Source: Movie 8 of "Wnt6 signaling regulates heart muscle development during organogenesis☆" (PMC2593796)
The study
The authors test what the secreted signal Wnt6 does in the heart of Xenopus embryos. They lower it with antisense morpholinos, which block translation of the Wnt6 mRNA, or overexpress it at chosen stages, then examine heart morphology and heart gene expression.

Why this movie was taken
It belongs to a set of live recordings of the heart area at stage 42 in embryos injected with control morpholino or with one of two Wnt6 morpholinos. By its caption this embryo received Wnt6 morpholino 3 (Wnt6MO3); the control is in Movie 4. Single view of the head and heart-forming region, anterior to the right (the dark disc is the eye). No fluorescent marker is mentioned; colours are those of the tissue and its pigment. Injected dose for this embryo, frame interval, playback speed and scale are not stated. The embryo's identity rests on the caption and file number, as no label is printed in the frames.

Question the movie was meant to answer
What does the heart area look like in this embryo, and what movement, if any, is seen there?

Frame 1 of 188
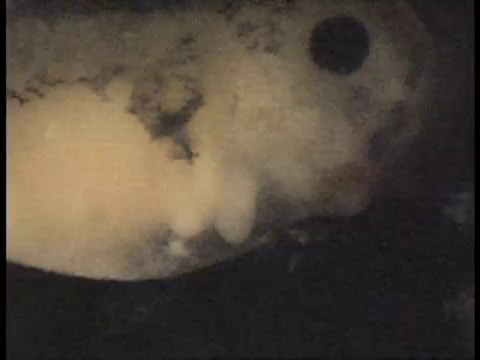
This is a stage 42 Xenopus tadpole, an age at which the heart normally beats just under the ventral skin, behind the jaw and gill region and in front of the yolk-filled gut. By then the heart tube has usually looped into atrium, ventricle and outflow tract. Waves of excitation pass through its muscle from inflow to outflow and drive blood to the gills and body. Wnt6 is secreted by the overlying epidermis; in later Xenopus work, lowering it enlarged the heart-muscle region at the expense of the pericardium (PMC9363125). Blocking its translation with Wnt6MO3 tests whether heart shape or contraction depends on it.

In this embryo the head has formed, with a heavily pigmented eye and scattered melanophores, and the gut is still opaque with yolk. Between them, two pale, rounded lobes hang into a translucent space, probably body cavity, bounded by thin ventral skin. In the control of Movie 4 the beating heart sits directly against the front of the yolky mass. The front lobe, greyer than the yolk, holds that place here and is the first candidate for the heart; the yellower rear lobe is probably liver or foregut. No blood-filled chamber is clearly recognisable. A single frame cannot show beating; rhythmic movement of one part would identify the heart.

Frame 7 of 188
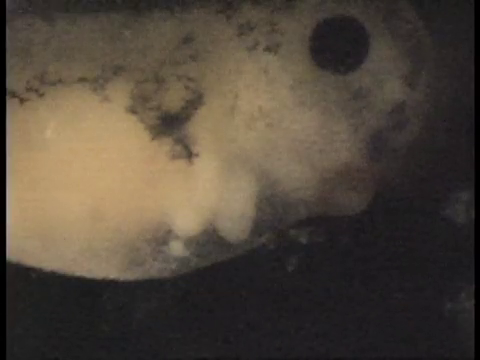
The front lobe makes no clear contraction over this short stretch. At most its tip begins to draw up very slightly, by less than the texture of the video allows one to be sure of. The rear lobe, the small bright body beside it and the thin ventral skin stay in place.

This does not mean the heart is silent. If the recording runs near ordinary video rate, seven frames cover about a quarter of a second, less than one beat at typical tadpole rates, and the muscle could be between contractions. The jaw and gill region is also still. That says little, because Xenopus tadpoles only begin to feed at about stage 45 (PMC8028753), and the jaw of the control in Movie 4 is just as still. The front lobe remains the place to watch, since a lobe of liver or foregut should not move on its own with a steady rhythm at heartbeat speed.

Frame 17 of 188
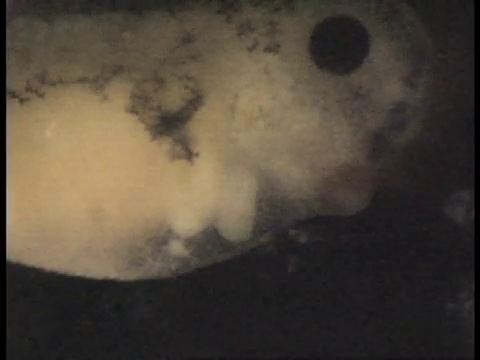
The front lobe makes a faint, twitch-like movement: from about frame 11 its hanging tip draws up and its lower front edge pushes forward, reaching the furthest point around frames 14 to 17. The shift is only about 3% of the lobe's width, close to the flicker of the video. Yet tip and front edge move together in the way a small contracting chamber would, while the rear lobe, ventral skin and jaw stay put. That favours muscle acting in or directly against the front lobe over a shift of the whole animal.

One twitch is not a rhythm. If this is a heartbeat, the lobe should relax and then repeat the movement at a regular interval. The brownish bulge below the mouth is probably the cement gland rather than a pool of blood, and it does not pulse. Whether lowered Wnt6 explains so small a movement needs the control for comparison.

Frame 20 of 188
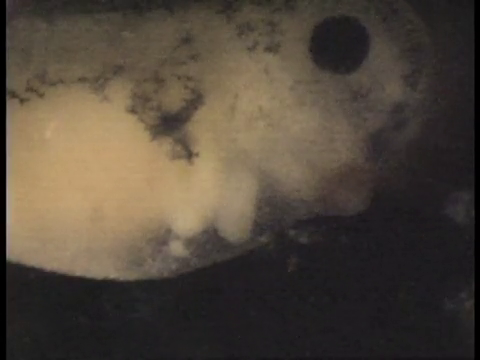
The front lobe relaxes: between frames 17 and 20 its tip drops back and its lower front edge withdraws, undoing the twitch that peaked just before. This return within a few frames suits muscle relaxing after a contraction, and the rear lobe and ventral skin again take no part.

The translucent tissue between the front lobe and the jaw stays unchanged apart from video-wide grain, and no separate chamber wall or pool of blood moves there. In the control of Movie 4 the moving heart is the rounded body directly against the yolky mass, with a quiet translucent space ahead of it. The same arrangement here, with the front lobe moving and the space ahead quiet, makes the front lobe probably the heart or part of it. It could still be a passive lobe pushed by a beating structure hidden behind it.

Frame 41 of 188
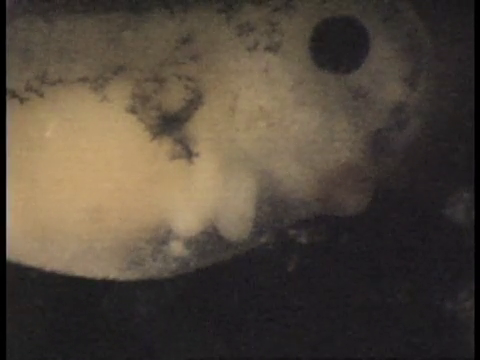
The front lobe completes one cycle and starts a second, so a faint heartbeat is now likely. Its tip hangs lowest around frames 22 to 26, rests in between, then draws up again by frame 41 as the lower front edge moves forward, about 27 frames after the first twitch. Every sixth frame nearly repeats the one before, as when a 25-frame-per-second camera recording is converted to 30. If the clip therefore plays at 30 frames per second in real time, the beats are about 0.9 s apart.

The control in Movie 4, handled the same way, beats about every 13 frames, or roughly twice as fast. Its front wall also moves by about 15% of the heart's width, against about 3% for the lobe here. This heart therefore probably has contractile muscle but beats slowly and very weakly. The mouth, probable cement gland and ventral skin do not follow the rhythm.

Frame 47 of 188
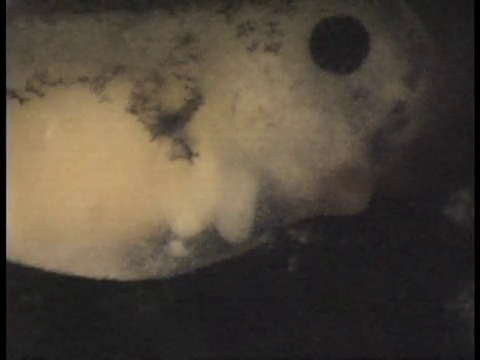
The front lobe passes the peak of its second contraction and relaxes. At frames 42 to 43 its tip is drawn up and its lower front edge is furthest forward; from frame 44 both return, and by frame 47 the tip hangs low again. The movement has the same direction and size as the first, which argues for a repeating muscle action rather than a chance shift. The rear lobe and ventral skin hold their outlines, and the softening and sharpening around the mouth comes and goes with video texture.

So small a stroke may move little blood. That would not quickly kill the tadpole: Xenopus embryos with no heartbeat at all survive for several days on oxygen that diffuses in from the water (PMC2786259), which would fit the intact eye and head here.

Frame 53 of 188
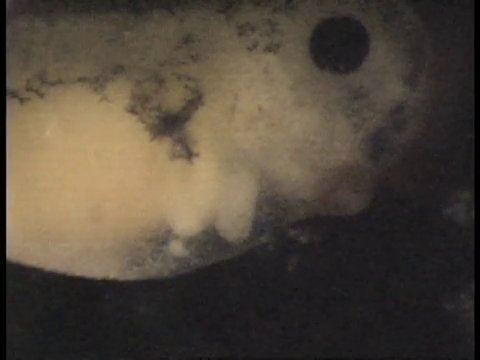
The front lobe finishes relaxing: its tip reaches its lowest point at about frame 51 while the lower front edge lies drawn back, and by frame 53 it has begun to settle towards its resting outline. The change is again confined to this lobe, so it belongs to the heartbeat cycle rather than to movement of the animal. The rear lobe, the small body beside it and the ventral skin hold their positions.

The dark cleft above the probable cement gland becomes more distinct about halfway through this interval. The lower edge of the gland does not drop, and the cleft sharpens as the video texture refreshes, so I would not call it jaw movement. Jaw muscle is skeletal and driven by nerves, whereas heart muscle generates its own rhythm; a still jaw beside a moving lobe is what a resting or anaesthetised tadpole would show.

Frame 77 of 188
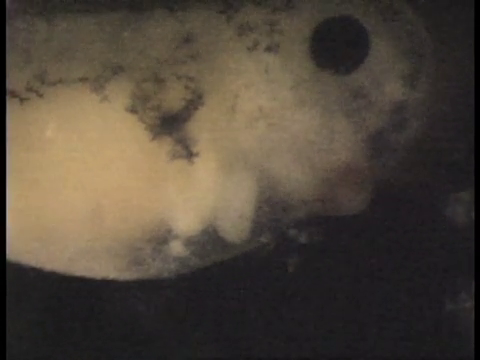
The front lobe beats a third time: its tip draws up over about frames 64 to 70, with the lower front edge pushed forward, then drops quickly by frame 76. Three contractions now lie about 27 frames apart, and this regularity makes a pacemaker-driven heartbeat the best explanation. At 30 frames per second that is close to 67 beats per minute, against roughly 137 in the control of Movie 4.

The lobe tilts and shortens slightly rather than visibly emptying: as the tip rises and the lower front edge advances, the upper front edge draws back a little. The rear lobe, ventral skin, jaw and probable cement gland do not share the rhythm. The slow rate could reflect a poorly paced heart, but anaesthetic or a cooler dish could also slow it, and this movie does not tell them apart.

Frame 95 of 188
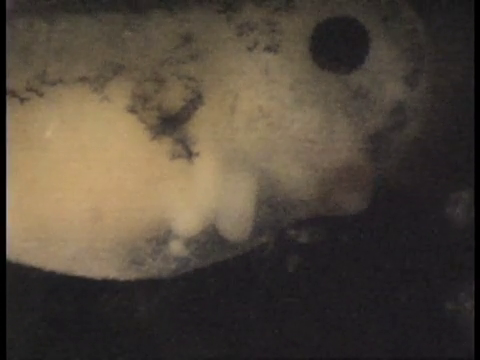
The front lobe relaxes and then contracts again. Its tip hangs lowest around frames 77 to 81, creeps upward, and by frames 93 to 95 is clearly drawn up as the lower front edge moves forward: the fourth beat is close to its peak. Most of each cycle is slow resting change, and the forward push of the front edge occupies only about a third of a second, as expected for a brief contraction between longer relaxations.

The space between the front lobe and the jaw only changes texture with the video. Its brightness holds, and no wall or blood pool moves there, so the lobe remains the only visible beating part. The rear lobe, ventral skin and jaw are still. The movement shows that some contractile tissue works; it does not show how much heart muscle there is.

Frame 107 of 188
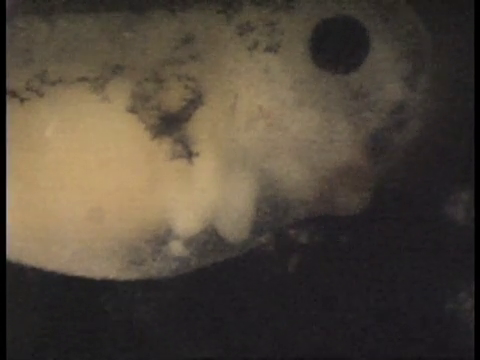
The front lobe reaches the peak of its fourth contraction at about frames 97 to 98 and then relaxes, its tip hanging lowest again by frames 104 to 105. The beat keeps its spacing of about 27 frames and its small size, so the rhythm is steady but feeble. The rear lobe, ventral skin and jaw again take no part.

In the gill region below and behind the eye, a few faint blood-tinted flecks become more distinct. They could be small clusters of red cells in gill vessels, but they neither travel nor pulse with the lobe. If they are blood, the weak stroke is not visibly moving it through these vessels; but they are close to the video's colour noise, and pigment is just as possible.

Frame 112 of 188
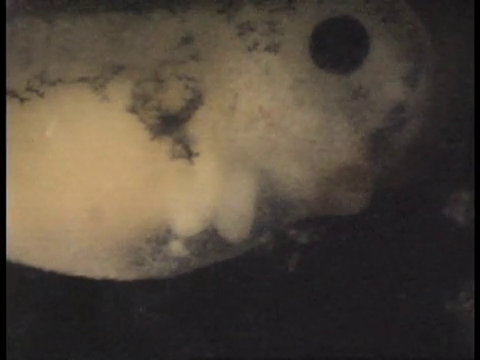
The front lobe is between beats: its tip draws up only slightly from its lowest position, and its lower front edge makes no forward push. Five frames are less than a fifth of the beat interval, so this pause is expected. The rear lobe, the small body beside it, the ventral skin and the jaw stay in place.

The faint reddish flecks in the gill region keep the same places, which makes a fixed tissue feature more likely than passing noise. They could be red cells stalled in gill vessels, or simply pigment, and they show no flow. The probable cement gland turns from reddish to browner without changing its outline, most likely from the video's colour refresh, so tint alone is weak evidence for blood.

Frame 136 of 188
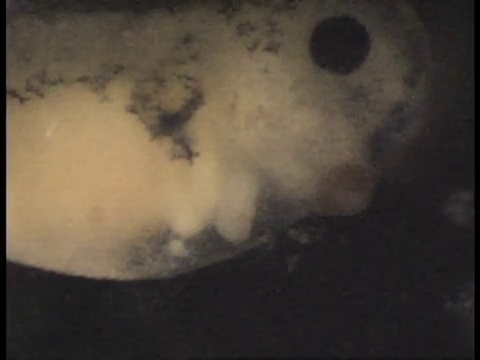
The front lobe beats for the fifth time: the tip draws up and the lower front edge pushes forward at about frames 119 to 125, and the lobe relaxes to its lowest position by frames 129 to 134. Peaks remain about 27 frames apart. A still jaw beside a steadily beating lobe is compatible with anaesthesia, since the usual tadpole anaesthetic, MS-222, leaves the heart beating in anaesthetised axolotls (PMC5617899). Jaw stillness is not needed to explain the weak beat.

The control heart in Movie 4 changes brightness by about 20% as it expands and contracts, probably because its lumen fills and its walls thicken. The front lobe's interior keeps its brightness to within about 1%. It may therefore have little lumen, or be too opaque for filling to show. The reddish flecks in the gill region blur by the end but never travel, so they show no blood flow.

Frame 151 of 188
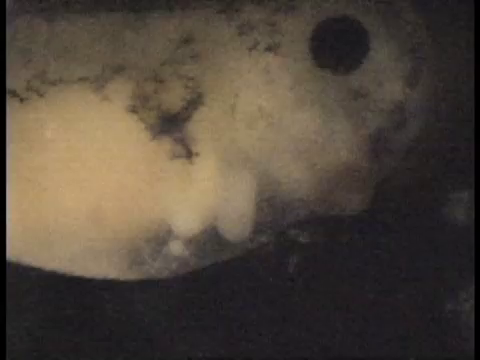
The front lobe rests for the first part of this interval and then contracts for the sixth time, its tip drawn up and its lower front edge furthest forward at about frames 149 to 151. The lobe is therefore near peak contraction at the end. The rear lobe and ventral skin hold their positions. The lower face and probable cement gland look paler and softer only in the last frame, when the whole video texture refreshes, so this is not a jaw movement.

The front lobe is greyer than the yolky gut and the rear lobe, so it probably holds less yolk. That contrast, together with a rhythm confined to this lobe, fits heart tissue better than liver, although a heart muscle marker would be needed to prove it. The gill-region flecks lose most of their red tint in the same refresh, which weakens them as evidence of stalled blood.

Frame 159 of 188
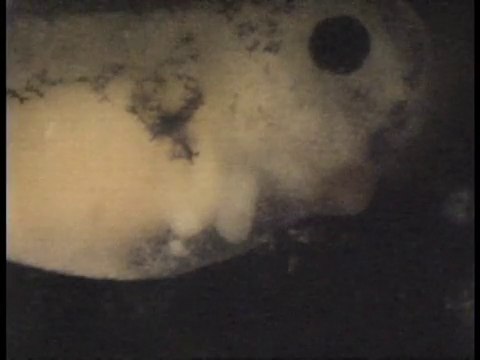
The front lobe relaxes from its sixth contraction. From about frame 152 its lower front edge withdraws and its tip drops, so the lobe looks more tapered by frame 159. A video-wide sharpening near the start makes this easier to see, but the same taper has followed each earlier contraction, and the rear lobe, the small body beside it and the ventral skin do not change shape with it. This is the relaxed half of the heartbeat.

The neighbours' stillness shows how weak the stroke is. In the control of Movie 4 the beat tugs the front of the yolky mass and the overlying pigment cells; here nothing beside the lobe is visibly nudged. The probable cement gland regains its reddish tint while the gill-region flecks stay faint, so colour remains poor evidence for blood.

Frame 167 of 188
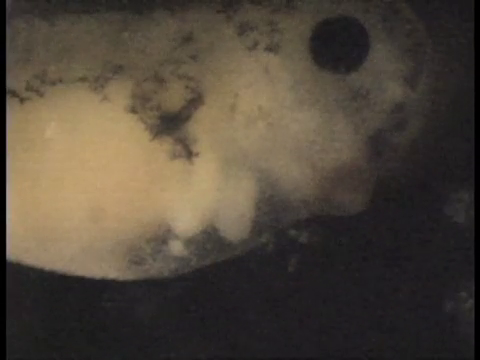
The front lobe is in the resting part of its cycle, its tip low at first and drawing up only slightly, with no forward push of the lower front edge. At 30 frames per second the interval lasts about a quarter of a second, much less than the beat spacing of roughly 0.9 s, so no contraction is expected. The rear lobe, the small body beside it, the ventral skin and the jaw stay where they were.

The translucent tissue ahead of the front lobe changes only with the video texture, with no border moving, so there is no sign of blood entering or leaving a chamber there. The gill-region flecks remain fixed and now look brownish rather than red; since their tint follows the video, it does not decide between pigment and stalled blood.

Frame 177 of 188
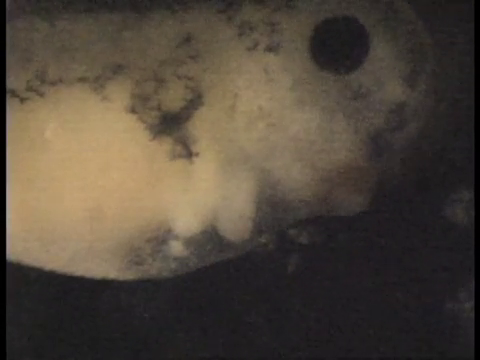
The front lobe contracts for the seventh time: its tip is drawn up from about frame 172 and its lower front edge is pushed forward by frame 177. The beat is as regular and about as large as at the start, so the muscle is neither tiring nor recovering over these few seconds. The rear lobe, ventral skin and jaw hold still, and the probable cement gland shifts only in tint.

The weak beat does not reveal how lowered Wnt6 acts. In later Xenopus work, Wnt6 knockdown widened the heart-muscle region and narrowed the pericardium (PMC9363125), so this heart need not be short of muscle: muscle in a misshapen wall, or one without a normal pericardial space, might also move little. Too little working muscle remains possible. Heart sections and muscle-gene expression would separate these.

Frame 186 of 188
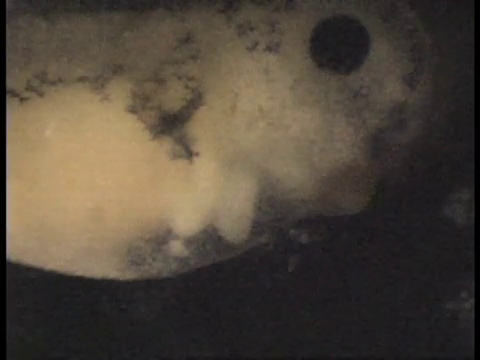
The front lobe relaxes from its seventh contraction: the lower front edge draws back after about frame 179 and the tip hangs low again by about frame 184. Through the recording the lobe has beaten about every 27 frames, while the rear lobe, ventral skin and jaw have kept out of the rhythm.

The ventral skin lies close to the front lobe's tip and does not balloon between lobe and jaw, where the pericardium should be, so any fluid swelling is mild at most. In other work, tadpoles with non-beating ventricles developed swelling beyond stage 41 (PMC4990356); the weak beat here may keep some fluid moving, though that is a guess.

The embryo therefore shows a formed head and probably a heart that beats weakly, slowly and without visible filling. That fits a heart effect of lowering Wnt6, but one embryo cannot establish it.

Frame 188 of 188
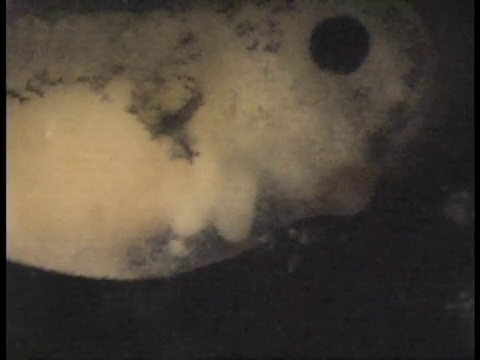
The front lobe ends the recording in its relaxed position, tip low and lower front edge drawn back; the next contraction is not due for more than half a second. The rear lobe, the small body beside it, the ventral skin and the jaw hold their positions, and slight softening of the face and gut comes with the video texture.

The pigmented eye and shaped head argue against a gross arrest of development, so the feeble beat is probably a more local defect, although only part of the opaque gut is visible and its coiling cannot be judged. The control in Movie 4, with twice the rate and a much larger stroke, shows what this heart lacks. A Wnt6MO2 embryo in Movie 7 also moves only weakly, which makes an off-target effect less likely, but a second Wnt6MO3 embryo in Movie 6 beats strongly at the control's rate, so severity varies.

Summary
In a stage 42 Xenopus tadpole, the heart normally lies under the ventral skin between the jaw and the liver. Its muscle contracts in waves from inflow to outflow and drives blood to the gills and body. This Wnt6MO3 embryo has a pigmented eye, a shaped head and a yolk-filled gut. Two pale lobes hang in front of the gut: the greyer front lobe, probably the heart, and a yellower rear lobe, probably liver or foregut.

The front lobe beats faintly and regularly. Seven times, near frames 15, 42, 69, 97, 123, 150 and 176, its tip draws up and its lower front edge pushes forward, then both return. The movement is about 3% of the lobe's width and keeps its size throughout. The rear lobe, ventral skin and jaw do not share it. At 30 frames per second in real time, which a near-repeat of every sixth frame supports but does not prove, the record lasts about six seconds and the rate is about 67 beats per minute. The control in Movie 4 beats about twice as fast, and its front wall moves by about 15% of the heart's width.

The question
The heart area contains a simple, opaque front lobe in the heart's place, without clear atrium, ventricle or blood-filled chamber. The movement seen there is a weak, slow, rhythmic twitch of that lobe: compare frames 16, 43 and 97 (tip up) with frames 23, 51 and 105 (tip down). It is easily missed by eye.

The movie does not prove that the lobe is heart rather than a lobe rocked by a heart hidden behind it, nor that lost Wnt6 is the cause. Other embryos bear on cause: one Wnt6MO2 embryo (Movie 7) also moves weakly, but another Wnt6MO3 embryo (Movie 6) beats strongly at the control's rate. Rescue by Wnt6 mRNA that the morpholino cannot bind would be the stronger test.

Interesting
1. The beat comes about every 27 frames, against 13 in the control and in the Movie 6 embryo and 16 in Movie 7. A slow pacemaker, failure of every other impulse to reach this part, or cooling or anaesthetic could explain it. I am confident of the rhythm but not of the cause. Calcium imaging from inflow to outflow at a fixed temperature would decide.

2. The control heart's interior changes brightness by about 20% with each beat, while the front lobe's stays within about 1%. It may have little lumen, or a thick, opaque wall. In other work, Wnt6 knockdown widens the heart-muscle region at the expense of pericardium (PMC9363125), so weak movement need not mean too little muscle. My confidence is low. Sections stained for cardiac troponin and pericardium would test this.

3. Faint reddish flecks in the gill region stay fixed (clearest around frame 107), although their tint varies with the video. They could be stalled red cells, which would mean the weak stroke does not drive flow there, or pigment. My confidence is low. Haemoglobin staining and high-speed imaging of the gill vessels would test this.

